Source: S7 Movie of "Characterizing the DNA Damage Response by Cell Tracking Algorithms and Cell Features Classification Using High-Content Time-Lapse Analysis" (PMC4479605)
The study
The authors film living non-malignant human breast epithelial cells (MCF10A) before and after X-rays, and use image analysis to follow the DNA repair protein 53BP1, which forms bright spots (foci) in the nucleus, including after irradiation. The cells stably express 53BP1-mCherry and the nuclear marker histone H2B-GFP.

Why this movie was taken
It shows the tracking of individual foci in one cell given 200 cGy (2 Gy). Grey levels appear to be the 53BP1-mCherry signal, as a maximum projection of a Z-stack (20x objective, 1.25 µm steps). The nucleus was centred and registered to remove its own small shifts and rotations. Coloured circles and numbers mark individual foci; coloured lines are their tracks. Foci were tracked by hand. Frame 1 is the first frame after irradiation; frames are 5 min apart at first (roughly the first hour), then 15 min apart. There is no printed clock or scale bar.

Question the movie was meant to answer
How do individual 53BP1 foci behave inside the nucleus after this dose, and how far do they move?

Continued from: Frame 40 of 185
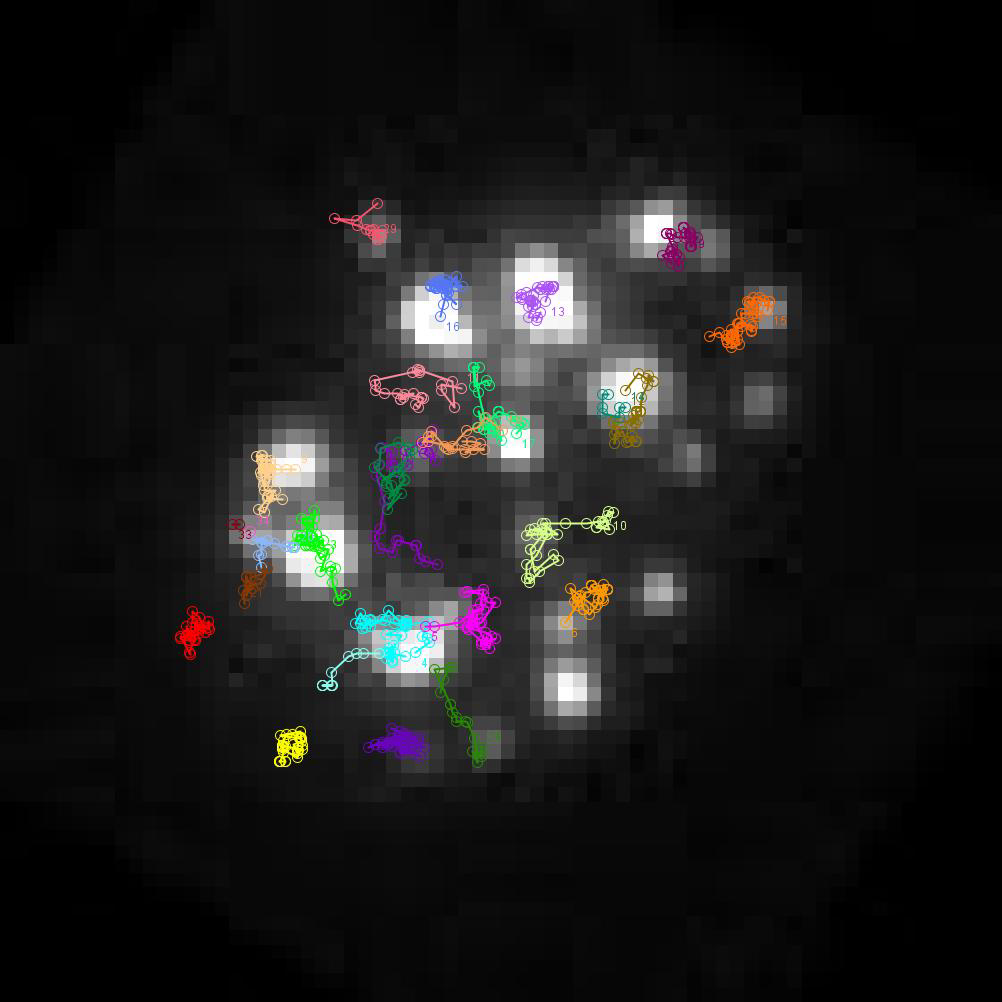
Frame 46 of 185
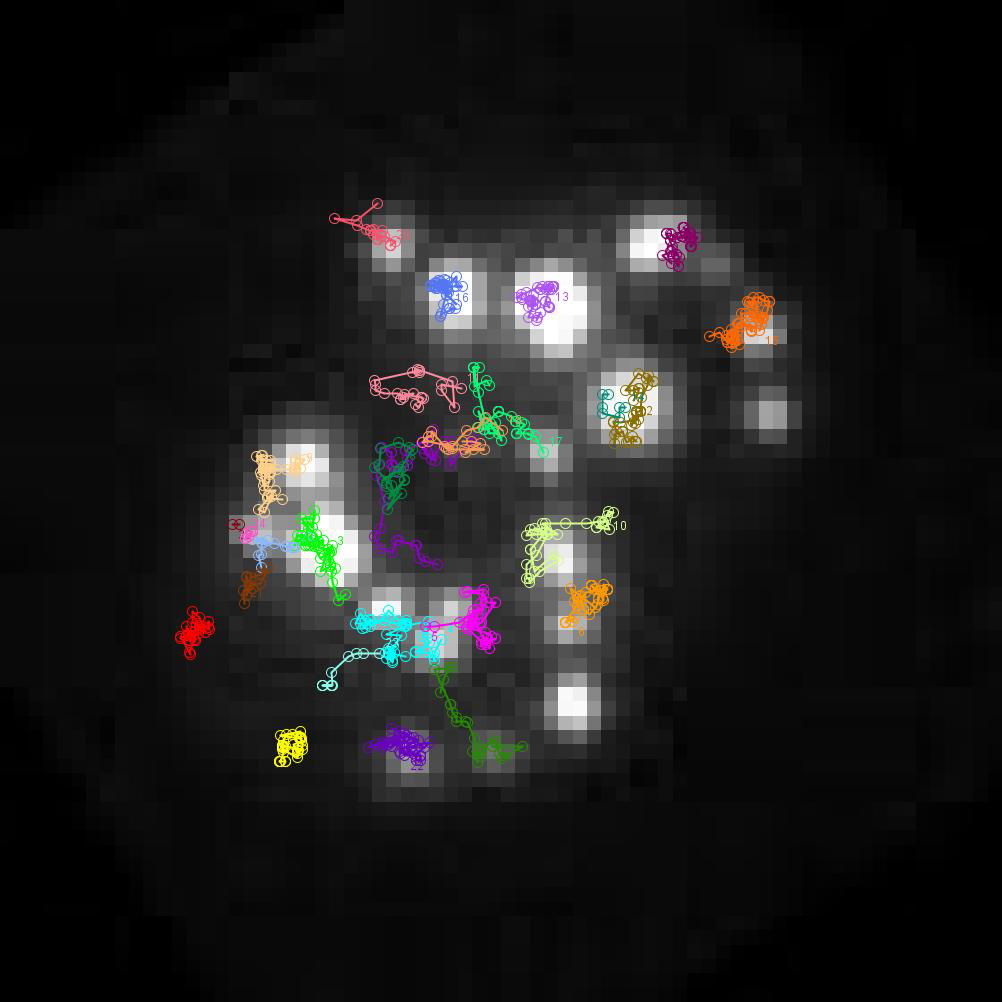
Over about 90 minutes, this nucleus is losing some 53BP1 domains while others hold or regain protein. The weaker half of the split focus 6 fades within about 45 minutes, as does a small spot beside 12. Focus 17 stays bright at first, then dims as it moves away from its old cluster toward 12. These losses fit 53BP1 release after repair, with no clear sign of absorption by neighbours.

The 4/5 domain loosens into separate weaker spots, so its compaction was probably reversible clustering of distinct damaged sites. Focus 22, barely above the nucleoplasmic pool for several hours, strengthens almost in place to more than twice the pool. A dim focus is therefore not necessarily a finished one: this site may have recruited 53BP1 again or moved back into focus. A spot also strengthens steadily beside track 10, either the same site returning or another one.

Focus 16 shrinks back, whereas 13 stays bright and broad, suggesting persistent or complex damage. Focus 29 strengthens modestly.

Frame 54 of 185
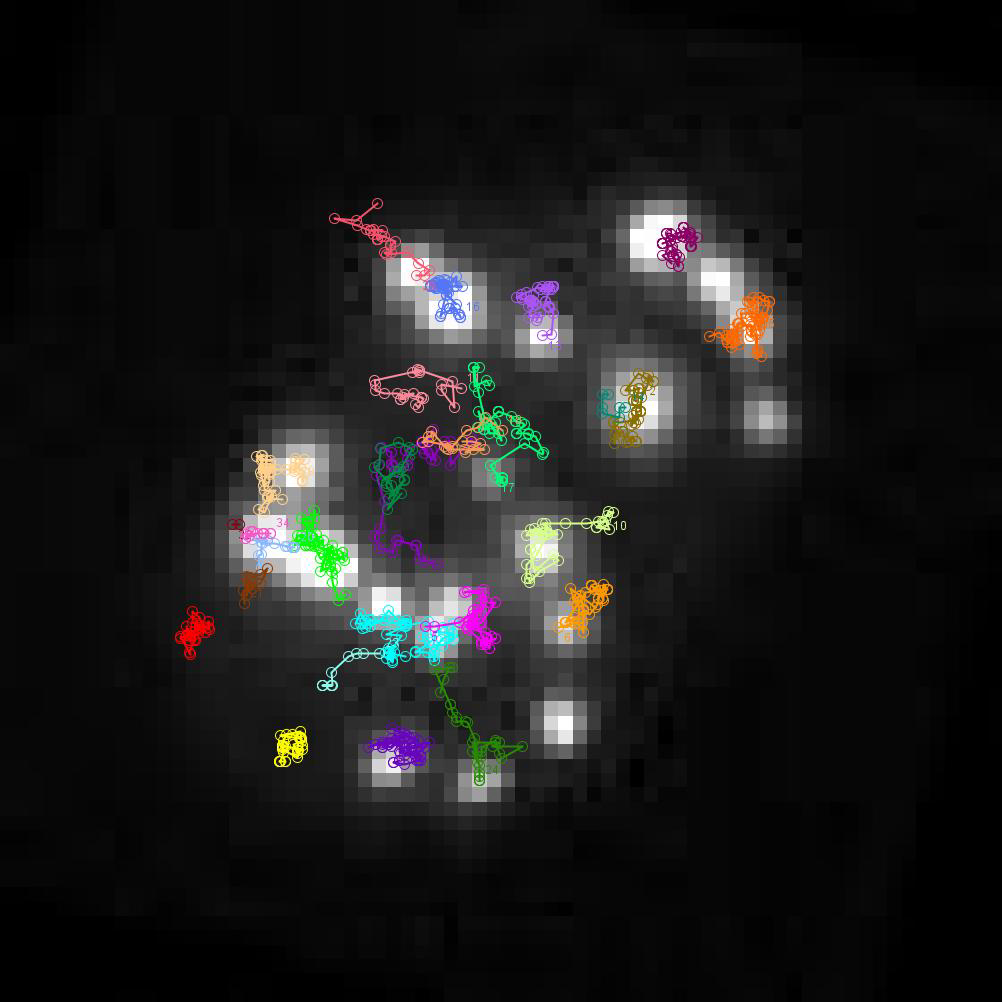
Over about two hours, this nucleus unloads one of its strongest damage domains while 53BP1 builds up at others. Focus 13 declines slowly over the first hour, then loses about three quarters of its remaining signal within about 45 minutes, leaving a small spot of moderate brightness at its inner edge, so the persistence I inferred was only temporary. Probably much of the damage there is now repaired and 53BP1 released, though a lobe that appears on 16's side facing 13 could be a displaced fragment, and depth may contribute. Focus 12 stays bright and broad.

Focus 29 strengthens and moves steadily until it abuts 16, and 34 draws in beside 3. Both fit local clustering, which earlier contacts show can reverse. A faint site between 15 and its bright neighbour gains protein gradually, suggesting late recruitment or movement into focus.

Focus 17 fades near 12, and its track jumps to a weak spot nearer the nuclear centre that then strengthens slightly. This may be a different site, so I would not count that jump as real travel.

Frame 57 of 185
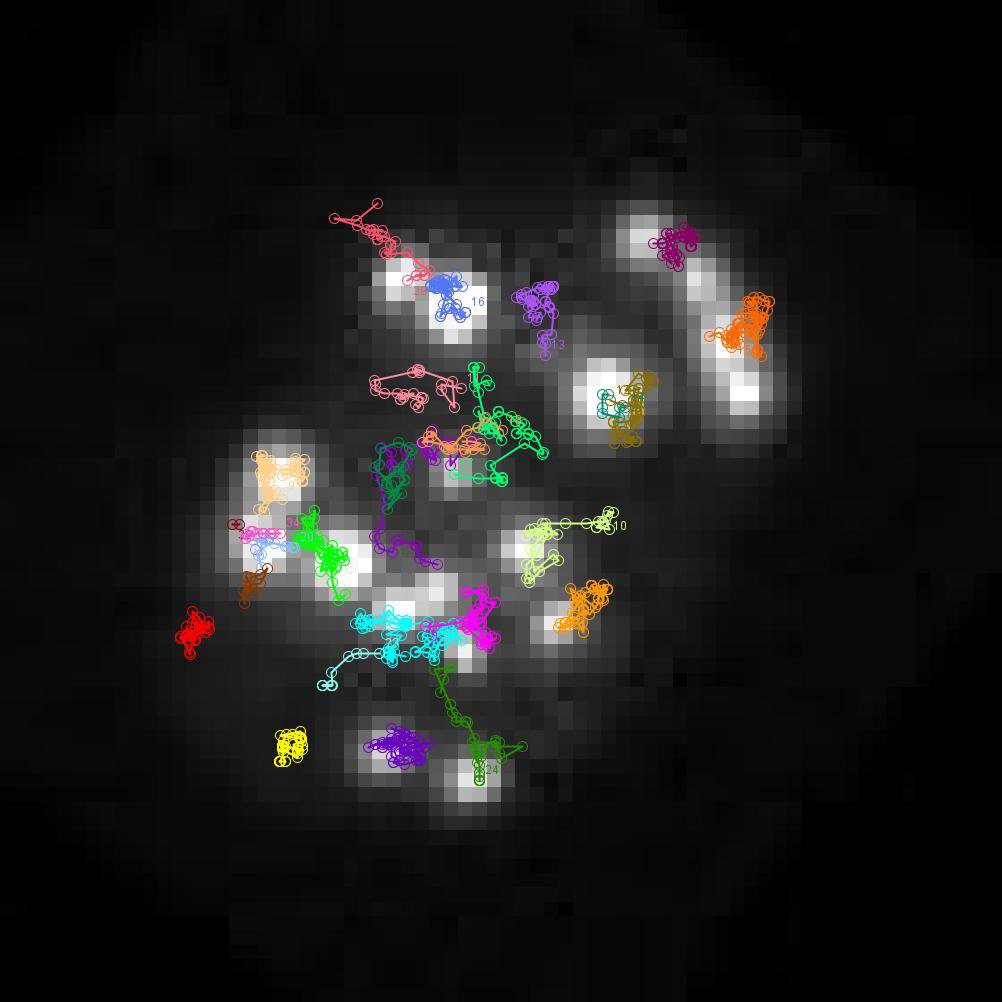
This nucleus keeps clearing individual damage domains while others retain 53BP1. Over about 45 minutes, the unmarked domain below 6 dims step by step in place and is nearly gone by the end, with no neighbour absorbing it. Focus 13's small remnant also fades, consistent with its earlier sharp loss being largely repair and 53BP1 release. Movement out of focus remains possible, especially for the domain below 6, which weakened and recovered before.

At the nuclear edge beyond 12, an unmarked site strengthens as it comes to abut the end of a chain of domains, while the bright domain at the opposite end dims. Protein is thus gained and lost independently within one neighbourhood. Focus 12 and most of this chain shift inward together in the last step, probably reflecting nuclear deformation or residual registration error more than independent travel.

A gap opens between 34 and 3, so their contact did not last. Focus 16 stays bright, marking a site still loaded with 53BP1.

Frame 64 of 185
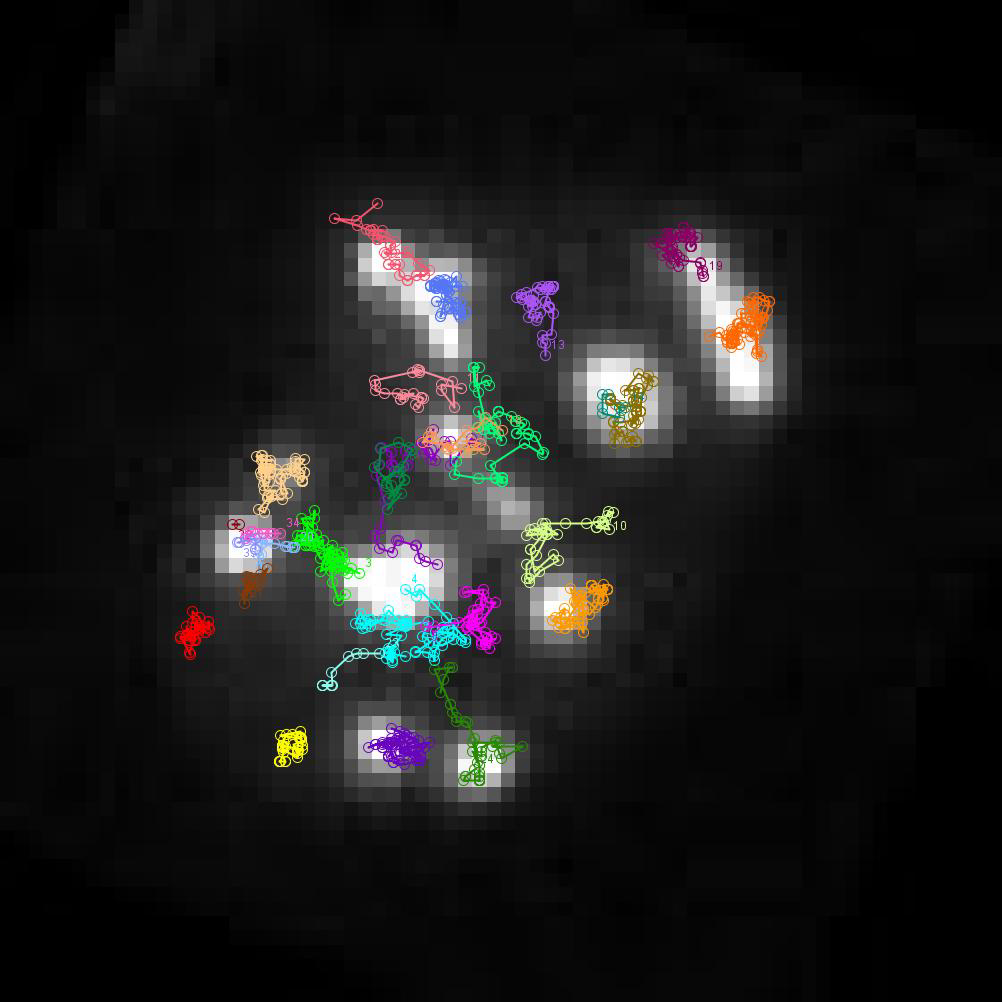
This nucleus is pulling several 53BP1 domains together while rapidly unloading another. Over about 1 h 45 min, focus 3 and the separate spots around 4 close their gaps, forming a patchy band and finally one large, bright domain. The small outlying spot near 4 disappears partway through, so joining as well as release may explain its loss. The 4/5 cluster loosened earlier, so this one may also be reversible, and overlap in depth remains possible.

The strong domain beside 34, on the side toward 16, holds for over an hour, then fades to a faint trace within about 30 minutes. The neighbour at 34 does not brighten to match, so 53BP1 release after repair is likely, as at 13.

Focus 16 extends a lobe inward and links with 29 into a band, consistent with chromatin stretching or several sites separating. The remaining spot at 6 strengthens, so its earlier weakening was not final clearance. The spot near 10 drifts inward and dims in the last step.

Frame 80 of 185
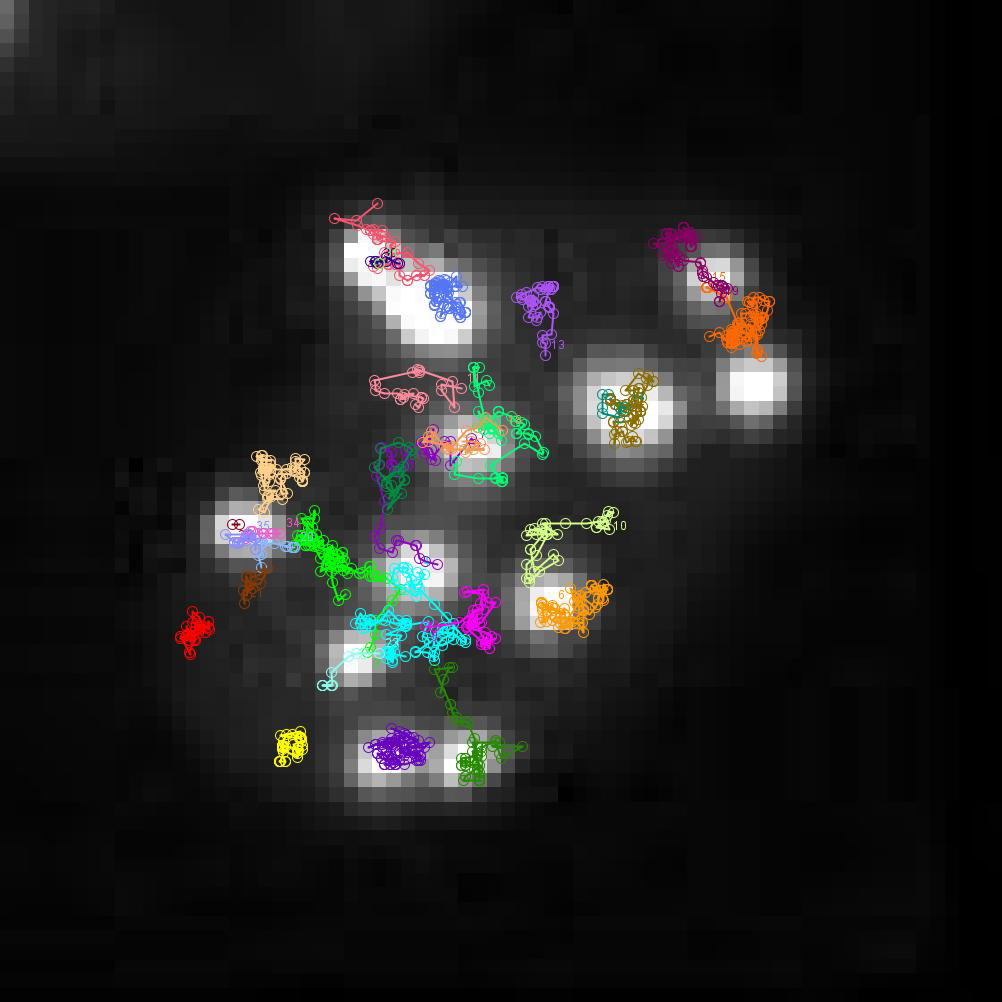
Over about four hours, this nucleus separates damage domains that had clustered, while most others keep their 53BP1. The large 3/4 domain stays massed at first, then narrows and stretches. Over roughly the last two hours it parts into two weaker spots: one stays at 4 and the other, tracked as 3, moves outward until about two focus widths separate them. The earlier gathering was therefore reversible, probably because distinct damaged sites stayed on separately moving chromatin while losing some 53BP1.

The chain beyond 12 also resolves into two spots. Track 15 steps onto the spot at 19, so a change of assignment may exaggerate its travel. Focus 12 grows a lobe but rounds up again, whereas 16 draws in its inward lobe and becomes broad and bright.

The spot near 10 fades within about an hour, consistent with 53BP1 release. Foci 6, 22 and 24 persist nearly in place; roughly 18 hours after exposure, these remaining domains may mark slowly repaired or complex damage.

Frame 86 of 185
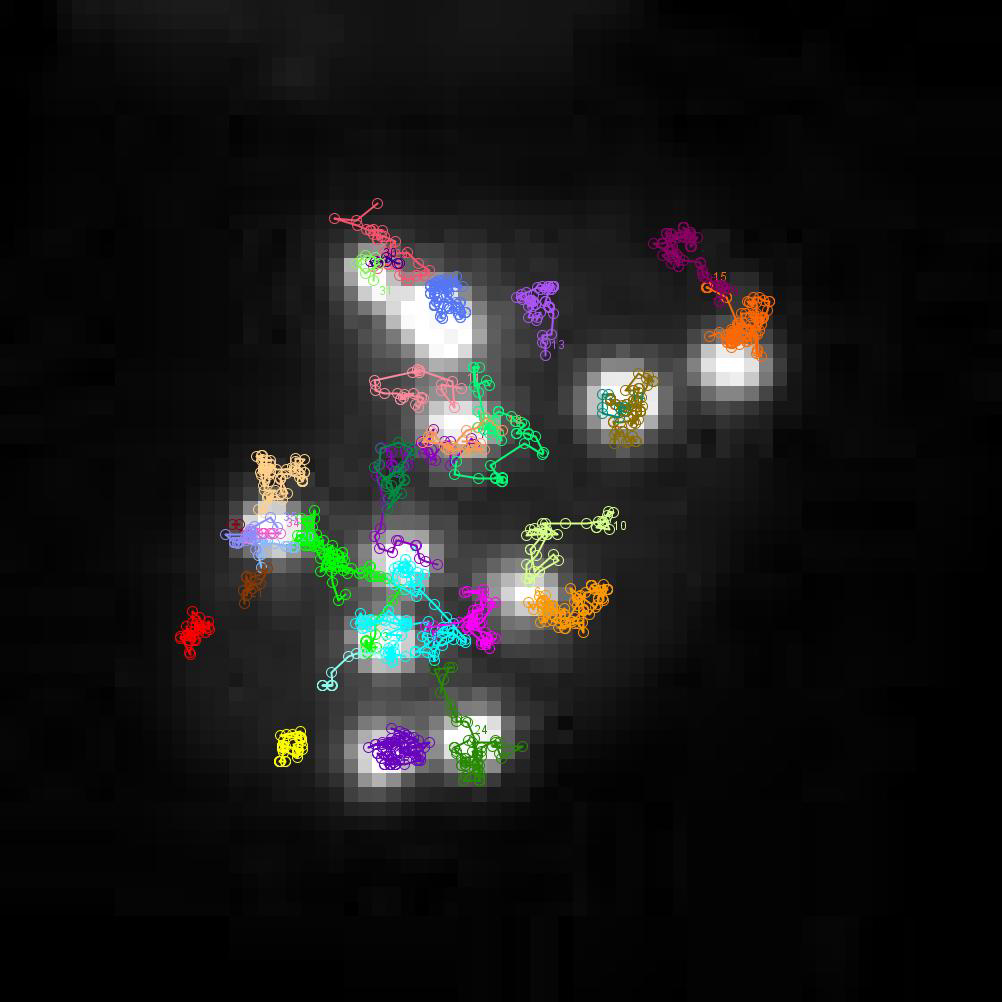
Over about 90 minutes, this nucleus unloads 53BP1 from one edge domain while most others persist. The spot at 19, onto which track 15 had stepped, dims sharply within about 15 minutes and is essentially gone by about an hour. Its bright neighbour neither moves to meet it nor brightens to match, so repair and 53BP1 release are more likely than joining, though loss from focus remains possible.

The outer lobe of the 16 band, now tracked as 31, weakens and narrows while the main body of 16 stays bright, so linked sites are again changing independently.

Foci on opposite sides move inward: 6 and the neighbour of 15 from one side, 34 and the outer spot of the former 3/4 domain from the other, and 24 more slightly. Leftover translation or rotation alone would not produce such convergence, so the nucleus probably contracted or changed shape, carrying tethered chromatin with it. Part of each track's length may therefore reflect nuclear deformation.

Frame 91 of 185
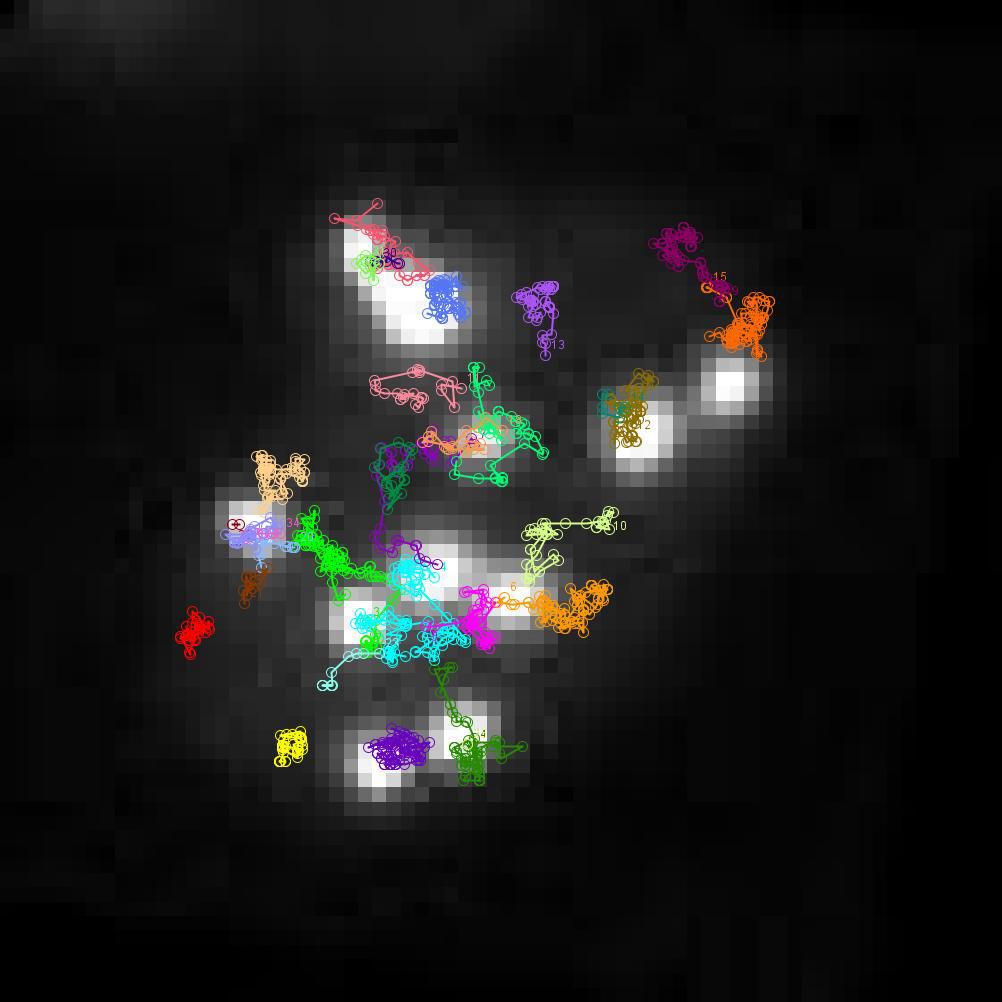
Damaged domains in this nucleus are changing partners, with little clear loss of 53BP1 over about 75 minutes. Focus 6 continues inward by roughly a focus width while 4 broadens toward it, and by the end the two form a bright band. The other half of the former 3/4 domain, still tracked as 3, stays apart. Chromatin motion is probably bringing tethered sites into contact, since earlier contacts here often reversed; overlap in depth is also possible.

The lobe at 31 brightens again and reaches outward, so its earlier weakening was not lasting repair. Focus 34 steps back outward within about half an hour, although the nucleus as a whole stays roughly 5% shorter along its long axis than a few hours earlier, so that return looks like local chromatin movement rather than re-expansion of the nucleus. Focus 12 shifts about a focus width away from its long-held position, soon after 34 steps outward, possibly with local deformation.

The central focus between 16 and 4 dims modestly, and the neighbour of 15 becomes smaller, consistent with partial 53BP1 release. Focus 16 remains heavily loaded about 20 hours after exposure.

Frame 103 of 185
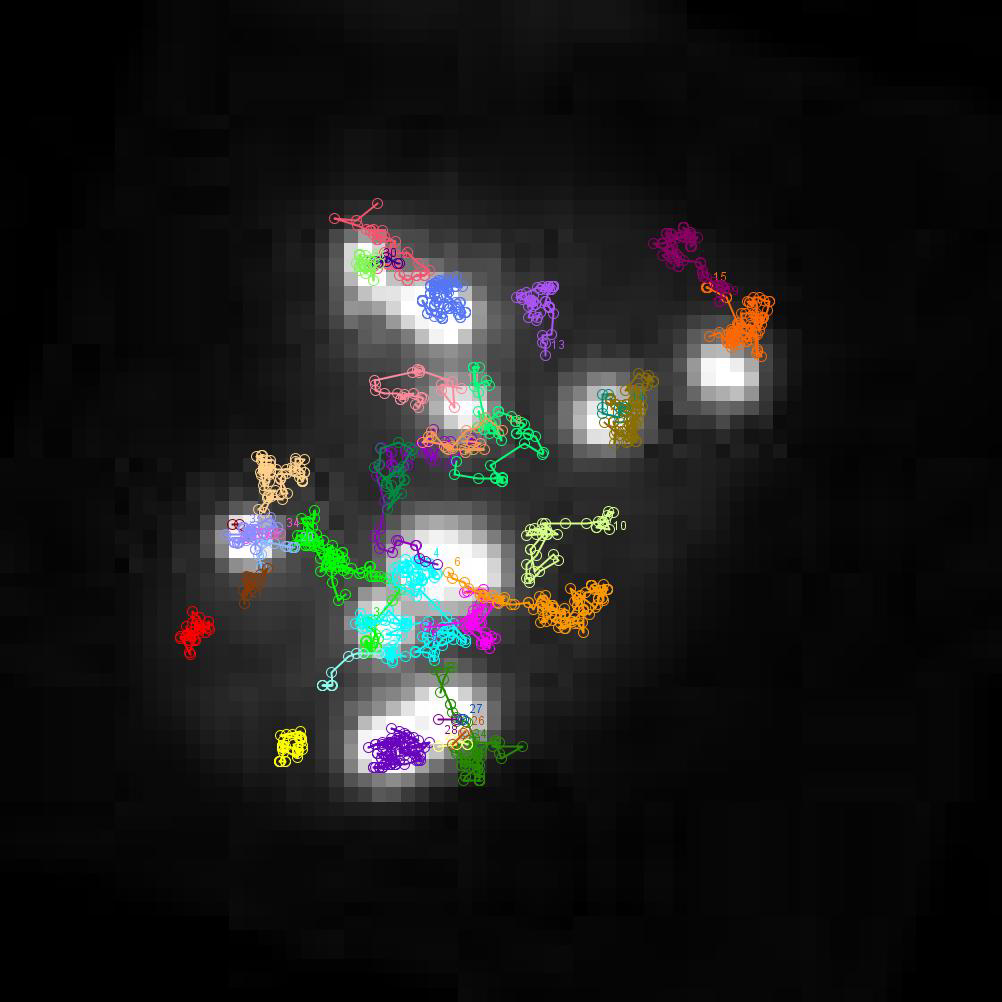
Damaged chromatin is gathering in two parts of this nucleus over about three hours, with no clear loss of a marked domain. Focus 6 separates slightly from 4, then rejoins and keeps moving inward until the two form one broad, bright domain. Focus 3 links to it midway, then becomes distinct again as 4 and 6 compact. Foci 22 and 24 likewise touch, part partly, and end as one elongated patch. This stop-start approach fits tethered sites jostling into contact, possibly followed by fusion, though overlap in depth remains possible. Several new track numbers crowd beside 24 without separate new spots, so they are poor evidence for fresh damage.

Focus 12 holds its displaced position for over an hour, then moves back inward, slightly past its long-held place, so that displacement was a reversible excursion. Late on, the central focus shifts toward 16 and strengthens, and the neighbour of 15 enlarges again, so their earlier weakening was not steady 53BP1 release. The body of 16 narrows but stays bright about 23 hours after exposure, consistent with damage still unresolved.

